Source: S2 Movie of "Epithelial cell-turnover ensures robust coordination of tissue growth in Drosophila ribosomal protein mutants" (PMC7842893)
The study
The authors examine how wing imaginal discs grow in Drosophila Minute larvae, which are heterozygous for a ribosomal protein gene mutation and have a prolonged larval period, and compare cell behaviour in the wing pouch (the region that becomes the adult wing blade) with wild-type.

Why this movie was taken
It is the mutant half of a live-imaging pair; S1 Movie is the wild-type counterpart. A wing disc from a late third-instar RpS3/+ larva was dissected and cultured, and part of the wing pouch was filmed by confocal microscopy. nub-Gal4 drives the S/G2/M-Green probe in the pouch; green marks cells in S, G2 or M phase. Single panel, no printed clock or scale bar. The caption states 10-min intervals for 7 hours, but the file has 31 frames, which would be about 5 hours at that interval, so the exact span is unsure.

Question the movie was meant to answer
How many cells divide in the RpS3/+ wing pouch during the recording, and how long do dividing cells take from S/G2 to M phase?

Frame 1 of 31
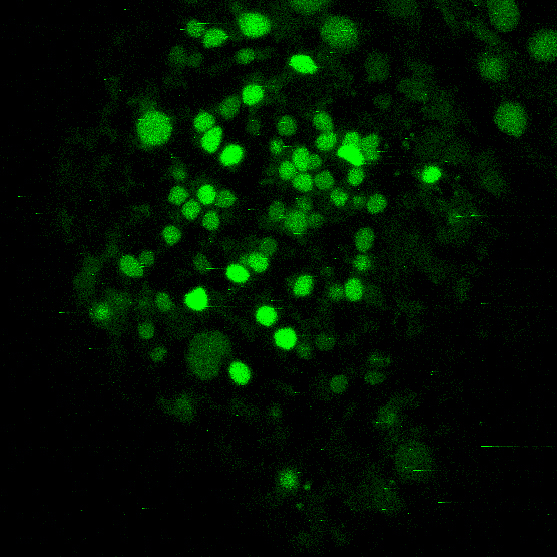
The wing pouch is a pseudostratified epithelium of tall, narrow cells whose nuclei lie at different depths; in wing discs generally, a nucleus is carried to the apical surface as its cell rounds up to divide (PMC7342018). S/G2/M-Green, driven here by nub-Gal4, accumulates after S-phase entry. Fucci-type probes of this kind are normally destroyed through APC/C around mitotic exit, so G1 cells go dark. A dividing cell should therefore spread its probe through a rounded body as the nuclear envelope breaks down, then yield two daughters that fade. RpS3/+ cells carry one working copy of a ribosomal protein gene, which in other Minute studies lowers protein synthesis and slows growth. The movie asks how often such cells divide and how long they take to pass from S/G2 to M.

The pouch cells are now cycling out of step: dozens of compact nuclei hold probe at very different levels among dark cells that may be in G1, out of focus or weakly expressing. Several intensely labelled cells may be late in G2, but brightness alone cannot stage them. Some moderately labelled neighbours cluster, perhaps sharing recent ancestry. The larger, paler, round bodies, mostly peripheral and evenly filled with probe, are probably cells already in mitosis; large flattened peripodial nuclei are the alternative, and only a change of shape would decide. No division can be scored yet.

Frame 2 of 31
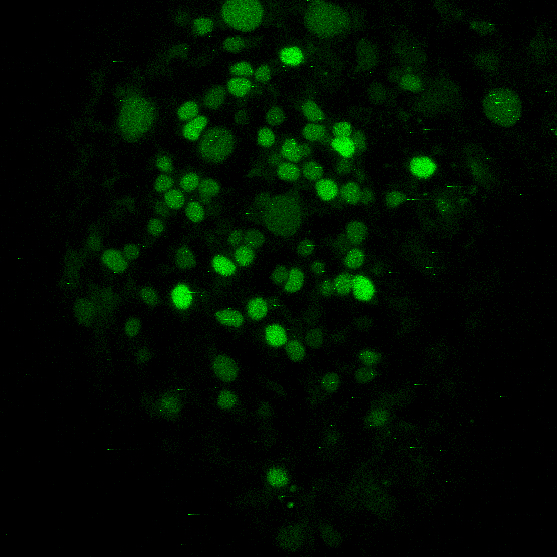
At least one pouch cell appears to enter mitosis. A compact, strongly labelled nucleus in the upper-left pouch is replaced, after allowing for tissue drift, by a round body about one and a half times as wide and much paler. This fits nuclear envelope breakdown, with the probe spreading from the nucleus through a rounding cell. A labelled nucleus at the upper edge changes the same way, and another large pale body appears in the pouch centre, where there had been only a diffuse nucleus. A large pale form can therefore arise within one interval from a compact nucleus, which favours mitotic cells over peripodial nuclei.

One such body in the lower pouch has vanished; it may have finished mitosis and destroyed its probe, or left the focal plane, and no daughter pair is clear. A strongly labelled nucleus newly present in the right-central pouch probably moved into focus, since nuclei of a pseudostratified epithelium shift in depth. Because the whole field dimmed by about a third, fading alone does not indicate mitotic exit.

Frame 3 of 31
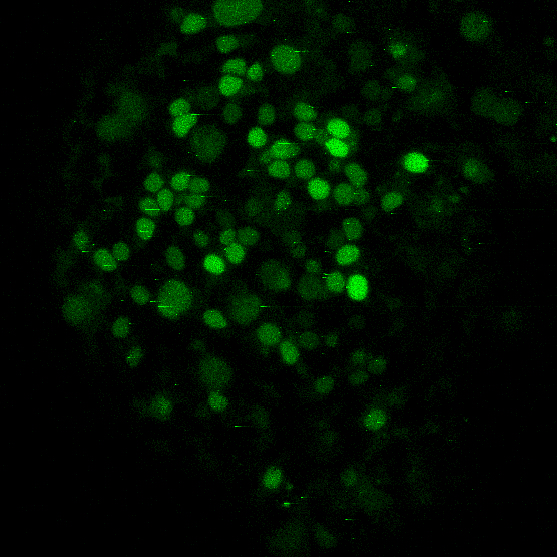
Pouch cells are now passing through both ends of mitosis. At the left and right margins, two large pale bodies have each become a pair of touching lobes, which fits late anaphase or cytokinesis and gives the first credible daughter pairs. The lobes still hold dim probe, so its destruction is probably incomplete when the cell splits. A third body, at the upper edge, has lengthened and may be in anaphase.

Other cells are entering mitosis: the intensely labelled nucleus in the left pouch and another near the top have each widened and paled within one interval, as nuclear envelope breakdown with cell rounding would produce. Moderately labelled nuclei in the lower-central pouch seem to do the same, so a cell need not look the brightest beforehand.

The large central body has almost disappeared, as has one at the upper edge, without clear daughters; mitotic exit or loss of focus could explain either. The strongly labelled right-central nucleus stays compact, presumably still in G2.

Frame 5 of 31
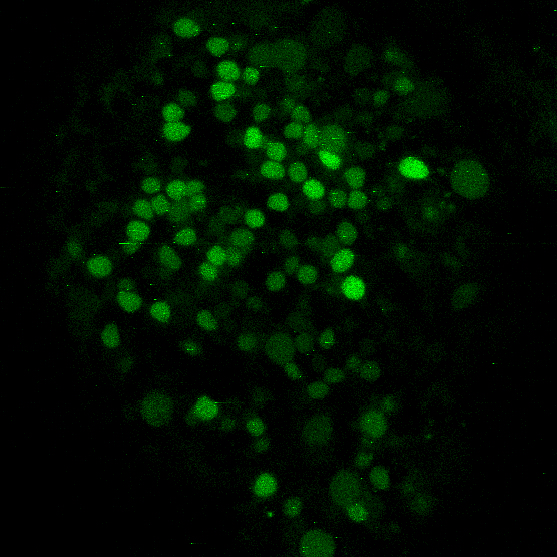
One cell near the top of the pouch can now be followed through mitosis. It had begun to swell and pale at frame 3, rounded up further, and is now two touching lobes, a likely late anaphase or cytokinesis. That puts probe dispersal to splitting at about two intervals, nominally 20 min, which measures M phase rather than the time spent in S/G2.

The two earlier daughter pairs at the side margins have almost faded while many compact nuclei kept their signal, which supports APC/C-driven probe loss in new G1 cells, although leaving focus could add to it.

Mitotic entry continues. About five compact nuclei in the lower pouch have become wide, pale bodies within one interval, and a cell at the right margin rounded up an interval earlier. In a strongly labelled upper pair, one nucleus has dispersed its probe while its neighbour stays compact, so adjacent cells enter independently. The brightest right-central nucleus is still presumably in G2. The left-pouch mitotic cell disappeared without clear daughters.

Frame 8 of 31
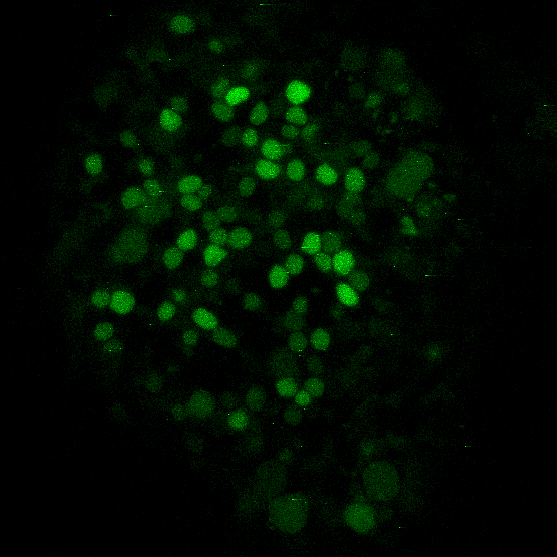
A strongly labelled cell at the right side of the upper pouch, compact since the start, has now gone through mitotic entry. It was compact at frame 5, widened and paled at frame 6, was fully round one interval later, and is now a long oval, probably in anaphase. Dispersal to elongation took one to two intervals, nominally 10–20 min, similar to the earlier timed cell.

Other cells keep a similar pace. A strongly labelled lower-pouch nucleus dispersed its probe by frame 6, stayed round through frame 7, and is probably the faint, elongated form there now. The compact member of the upper pair rounded at frame 6, about one interval after its neighbour, then dimmed without clear daughters. New pale, rounded bodies in the left and lower pouch replace moderately labelled nuclei, so entry continues.

The bright right-central nucleus held in presumed G2 in earlier notes is a different cell. It shrank and dimmed at frame 6 and recovered by frame 8 without rounding, which suggests a change in depth, although replacement by another nucleus cannot be excluded. Brightness is therefore a weak clock for S/G2, whose onset remains unseen in these dividing cells.

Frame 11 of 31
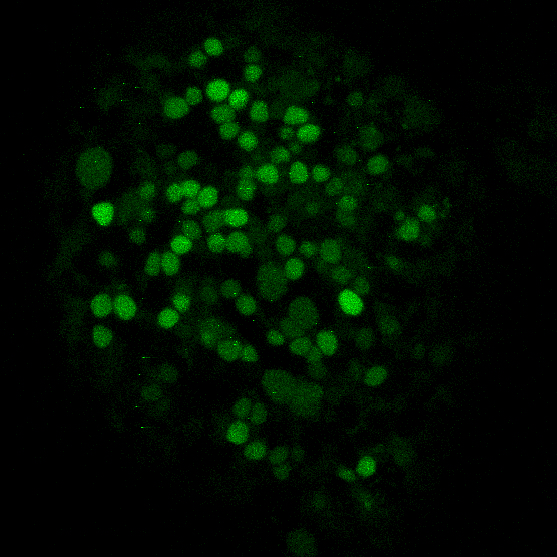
RpS3/+ pouch cells keep entering mitosis one by one and complete it quickly: at least eight labelled nuclei spread their probe into wider, paler bodies across this interval. The bright cell near the top was compact at frame 8, dispersed at frame 9, was diffuse and stretched at frame 10, and is now almost dark. A cell at the lower edge, already swelling at frame 8, formed two lobes by frame 10 and then faded. Probe dispersal to near-loss therefore takes about two to three intervals, nominally 20–30 min, consistent with rapid APC/C-driven destruction, although daughters sinking out of focus could contribute.

The two large touching bodies in the lower pouch are not sisters: each came from its own nucleus, one dispersing an interval after the other. Touching shapes alone would thus overcount divisions.

A nucleus at the left margin brightened sharply by frame 10, too fast for likely synthesis, so it probably moved into the focal plane. The right-central nucleus stayed bright and compact throughout, presumably in G2, giving only a minimum duration.

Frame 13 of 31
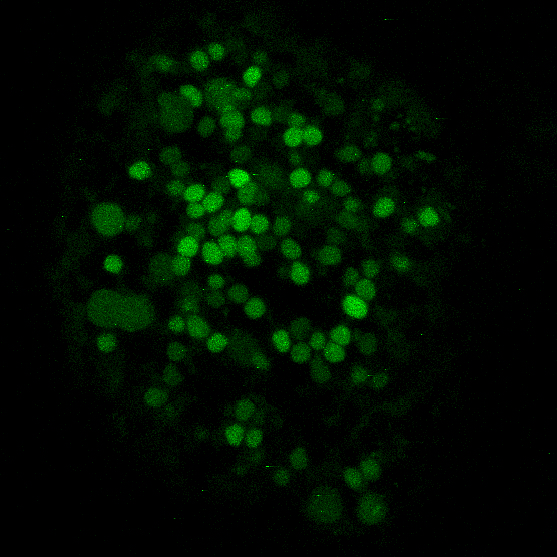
The pouch keeps up its rate of mitotic entry, with about eight labelled cells spreading their probe over these two intervals. The left-margin nucleus that brightened abruptly by frame 10 stayed compact through frame 12 and is now a large, pale, round body, so about three intervals (nominally 30 min) separate its appearance from mitosis. In wing discs, directed apical movement begins only about 14–19 min before metaphase and accompanies rounding, while earlier nuclear movement is mostly undirected (PMC7342018). This nucleus probably drifted into focus before its final mitotic movement. Other strongly labelled nuclei have just appeared in the left, central and right pouch, probably by similar shifts in depth.

The two large touching bodies below are neighbours that rounded in the same interval, each from its own compact nucleus, while a third neighbour did not. Shared ancestry might explain their synchrony.

Exit is also visible: the large upper-left body became two faint lobes at frame 12 and is now dark, a credible division. A central cell dispersed and almost faded within two intervals, without clear daughters. The brightest right-central nucleus has stayed compact since frame 8, and apparently since frame 2 apart from its dip at frame 6, giving presumed G2 a secure minimum of nominally 50 min and a likely one of 110 min.

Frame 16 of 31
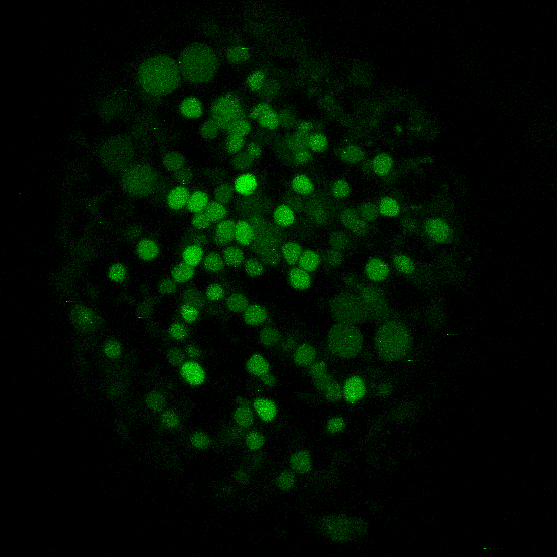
RpS3/+ pouch cells keep entering mitosis without losing pace: about ten labelled nuclei dispersed their probe over these three intervals. The long-compact, brightest right-central nucleus most likely dispersed at frame 14, and the rounded body there is now two faint lobes. That suggests at least 50–60 min of visible presumed G2, or 110–120 min if it is the nucleus first seen at frame 2, then roughly 20 min from dispersal to splitting (nominal times). A strongly labelled nucleus lay close beside it at frame 14 and is then lost, so the tracking is uncertain and the two lobes could come from two mothers.

Two neighbours just below it rounded together in the last interval, while the two large bodies at the upper edge began to disperse an interval apart, so these are four separate mothers and not sister pairs. Two touching lower-edge nuclei also rounded in the same interval, at frame 14, overlapped in outline as they dimmed, and are now gone.

The left-margin cell that rounded at frame 13 became irregular, faded and is gone. The touching left pair had nearly vanished by frame 14, without clear daughters.

A strongly labelled lower-pouch nucleus appeared within one interval, probably by moving into focus. The bright nucleus near the centre remains compact, presumably in G2.

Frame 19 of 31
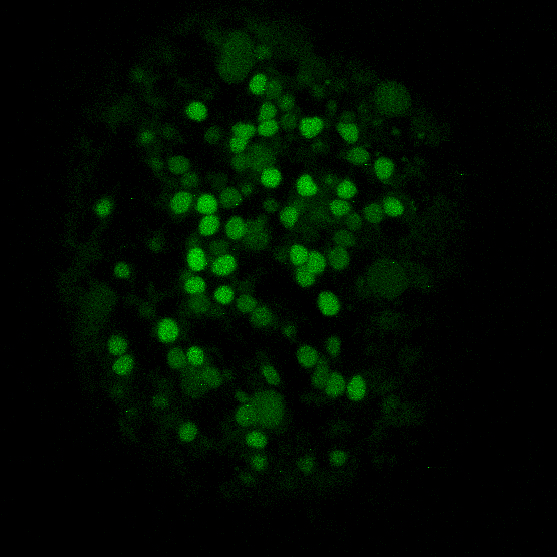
RpS3/+ pouch cells keep up their mitotic rate, with roughly eight to ten more dispersing their probe, still singly and scattered. A cell at the upper edge, beside the two large bodies now gone, gives a clean M-phase time: it was compact at frame 16, round at frames 17 and 18, and is now a long oval, probably in anaphase. That is again about two intervals, nominally 20 min. A left-margin cell faded over a similar time, and a lower-edge cell appeared to resolve into two lobes at frame 17 before going dark, a likely division.

The two neighbours that rounded together faded by frame 18 without clear daughters, so they are likely but unproven divisions.

A nucleus in the right-central pouch emerged faintly at frame 17, then enlarged and brightened, probably by moving into focus; it has not rounded. Three touching nuclei nearby stayed compact throughout, presumably in S or G2. The bright central nucleus cannot be followed securely after frame 17, so its G2 exit is not timed.

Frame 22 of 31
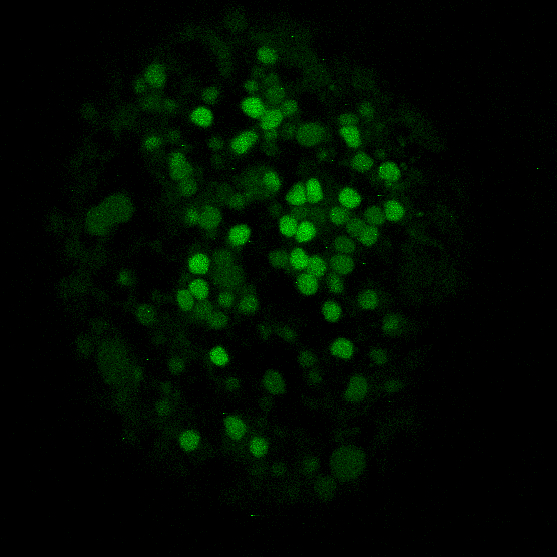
RpS3/+ pouch cells are still dividing asynchronously, with about eight labelled nuclei dispersing their probe over this interval. The left-margin cell gives the cleanest sequence: its nucleus came into view, compact, only at frame 19, the cell was round and about 1.7 times as wide at frame 20, stayed round at frame 21, and is now two joined lobes, probably in late anaphase or cytokinesis. Rounding to splitting again takes a nominal 20 min. The nucleus reached this plane just one interval before rounding, as expected in wing discs, where apical movement accompanies mitotic rounding (PMC7342018). Total probe fell by over a third between frames 21 and 22, so destruction probably begins as the cell divides.

A lower-right pouch cell dispersed at frame 20, elongated at 21 and is now dark, fitting mitotic exit. A strongly labelled lower-left cell rounded and faded without clear daughters. Of two neighbours at the lower-left margin, one rounded and has elongated while the other stayed compact. A left-central and a lower-edge cell have newly rounded.

The three touching right-central nuclei remain compact since frame 16, so their presumed S/G2 lasts at least a nominal 60 min. A bright nucleus nearby gained a labelled partner within two intervals; newborn daughters should be dimming, so the partner probably moved into focus.

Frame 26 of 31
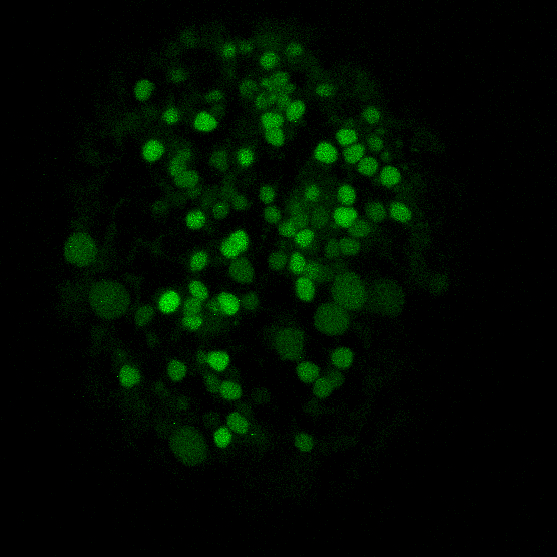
RpS3/+ pouch cells show no loss of mitotic pace: at least a dozen labelled nuclei dispersed their probe over these four intervals. The two-lobed left-margin cell vanished by the next frame, supporting rapid probe loss around cytokinesis. An upper-left cell rounded at frame 23 and had almost faded by frame 25, so M phase again takes roughly 20 min (nominal), although no daughters resolved.

Two adjacent right-central cells now look like a daughter pair but are separate mothers: the upper dispersed at frame 25, the lower one interval later. The lower is the nucleus that emerged at frame 17. It was compact in every frame through 25, so it spent at least a nominal 80 min visible in presumed S/G2 before mitosis, the most secure such interval so far. The upper had appeared only at frame 23, perhaps rising apically shortly before mitosis. The bright double-lobed form near the centre never passed through a pale, rounded stage, so it is more likely two overlapping nuclei than a division.

Two other central neighbours dispersed together and faded without clear daughters. Of the three touching nuclei followed since frame 16, two remain compact, extending presumed S/G2 to at least a nominal 100 min; the third dimmed, perhaps by sinking.

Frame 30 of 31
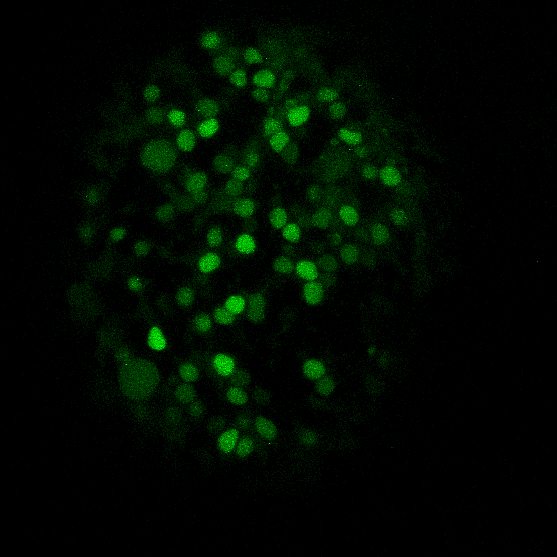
RpS3/+ pouch cells clear a batch of mitoses here, while fewer new ones begin. Roughly eight labelled nuclei dispersed their probe, but only about one in each of the last two intervals (lower-left, then upper-left pouch). Clearly rounded bodies are less than half as frequent as earlier. This dip could be chance, waning culture health or loss of focus, and is too brief to call a lasting slowdown.

The right-lower pouch, crowded with rounded cells at frame 26, is now mostly dark, as expected if their daughters entered G1 and destroyed the probe. One nucleus there dispersed at frame 27 and was gone by 29. A strongly labelled upper-right nucleus dispersed at frame 28 and is nearly lost now. Both fit a nominal 20 min M phase, though no daughters resolved. The left-margin body flattened at frame 28 before vanishing, a likely division.

Of the three touching right-central nuclei, the third widened and paled at frame 28 and then faded, perhaps in mitosis, while the other two stay compact, now a nominal 140 min in presumed S/G2.

The central double-lobed form separated into two compact nuclei, one later disappearing without rounding, which supports overlapping nuclei. A lower-left nucleus brightened abruptly, probably by moving into focus, so G2 cells still appear to be supplied.

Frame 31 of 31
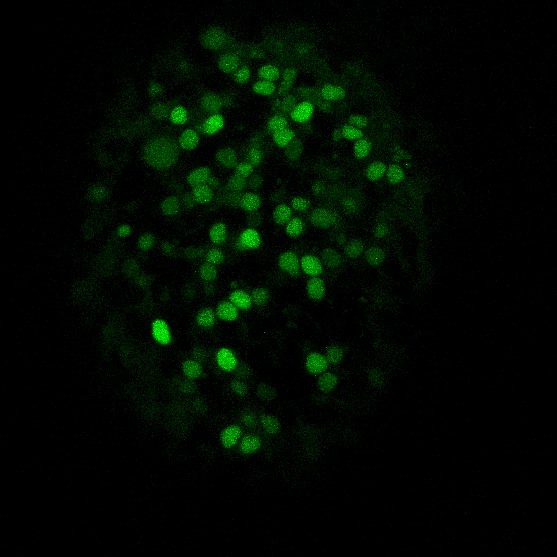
RpS3/+ pouch cells are still entering and leaving mitosis as the recording ends. The cell at the upper tip of the pouch has widened and paled, as nuclear envelope breakdown would produce. The large lower-left body, first dispersed around frame 29, is nearly dark, fitting another nominal 20 min M phase with rapid probe destruction, though no daughters resolve. The upper-left body that dispersed at frame 30 is still round.

One strongly labelled nucleus in the left-central pouch has been replaced by two smaller, dimmer compact nuclei. They could be daughters, but no rounded stage was caught, so neighbours changing depth are as likely. A bright right-central nucleus also dimmed abruptly, perhaps by sinking. The brightest lower-left nucleus remains compact, presumably in G2.

Overall, these notes count perhaps 80 probable mitotic entries, far fewer with resolved daughters. M phase is quick and fairly uniform; S/G2 has only minimum durations, because its onset was never seen.

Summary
The pouch epithelium divides asynchronously. S/G2/M-Green marks compact nuclei in S or G2. As a cell enters mitosis, the probe spreads into a larger, paler, rounded body, consistent with nuclear envelope breakdown; the cell then elongates or splits, and the signal is soon lost. In the clearest cell, over a third of the probe went in the interval when it split. APC/C-driven destruction, known for Fucci-type probes, probably explains this loss, although sinking out of focus can look similar.

RpS3/+ cells entered mitosis throughout, usually singly and scattered among labelled neighbours that stayed compact. The first credible daughter pairs appeared at frame 3 (nominally 20 min), and a left-margin cell went from compact to two lobes across frames 19–22. Clearly rounded bodies fell to less than half their earlier frequency around frames 28–31 (270–300 min), too briefly to establish a slowdown, and entry had not stopped at frame 31. Many compact nuclei remained labelled at the end, so the supply of S/G2 cells was not exhausted. If the file really spans 7 hours, all durations here lengthen about 1.4-fold.

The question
The movie answers partly. I estimate about 80 mitotic entries in this optical plane, uncertain by perhaps 20; shape-based counts gave 66 with strict and 111 with loose criteria. Only about eight daughter pairs or two-lobed cells resolved (notably frames 3, 5, 10, 12, 16, 17 and 22; the frame 16 lobes are uncertain). Probe dispersal to splitting or near-loss takes about two intervals, nominally 20–30 min (frames 3–5, 20–22).

S/G2-to-M time is not measured in full, because S-phase onset was never seen. The most secure case came into view at frame 17, stayed compact through frame 25 and rounded at 26, so it spent at least 80 min visible before mitosis. Another probably stayed compact from frame 2, with a dip at frame 6, until about frame 14 (110–120 min, uncertain tracking). Two neighbours stayed compact from frame 16 to the end, at least 150 min, without dividing. These are lower limits.

The wild-type S1 Movie shows the same sequence. Its clearest cells stayed round for two or three frames and split or faded two to three intervals after rounding, so M phase is similar, if anything slightly shorter in RpS3/+. The same strict count gave 57 bodies there against 66 here, and its rounded bodies also became scarcer in the second half. One disc of each, with different focus and nuclear crowding, cannot establish a difference in division number.

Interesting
1. Strongly labelled nuclei appeared abruptly, and some rounded soon afterward: one interval later at the left margin (frames 19–20), two for a right-central cell (frames 23–25), three for another left-margin cell (frames 10–13). In wing discs, directed apical movement accompanies mitotic rounding and starts about 14–19 min before metaphase, with mostly undirected movement before that (PMC7342018). The quickest arrivals fit this; the nucleus that entered view at frame 17 and waited 80 min does not, and probably drifted into focus. Moderate confidence; full-depth stacks with nuclear and membrane markers would test it, and would also allow S/G2 to be timed without losing cells.

2. Some neighbours rounded in the same interval or one apart (left pair, frame 12; lower-edge pair, frame 14; right-central pair, frames 25–26). Shared ancestry or local signals could synchronise them, but chance is plausible in so active a tissue, and S1 Movie also has a neighbouring pair rounding together. Low confidence; test by clonal lineage tracing and by comparing neighbour timing with randomised positions.

3. Large rounded mitotic bodies often lay toward the pouch periphery (frames 5, 13, 22), while compact nuclei crowded the centre. The focal plane probably cuts a domed epithelium nearer its apical surface at the edges, and crowding hides rounded cells in the centre; a real regional difference in division is possible. Low to moderate confidence; phospho-histone H3 counts through whole fixed pouches would separate these.

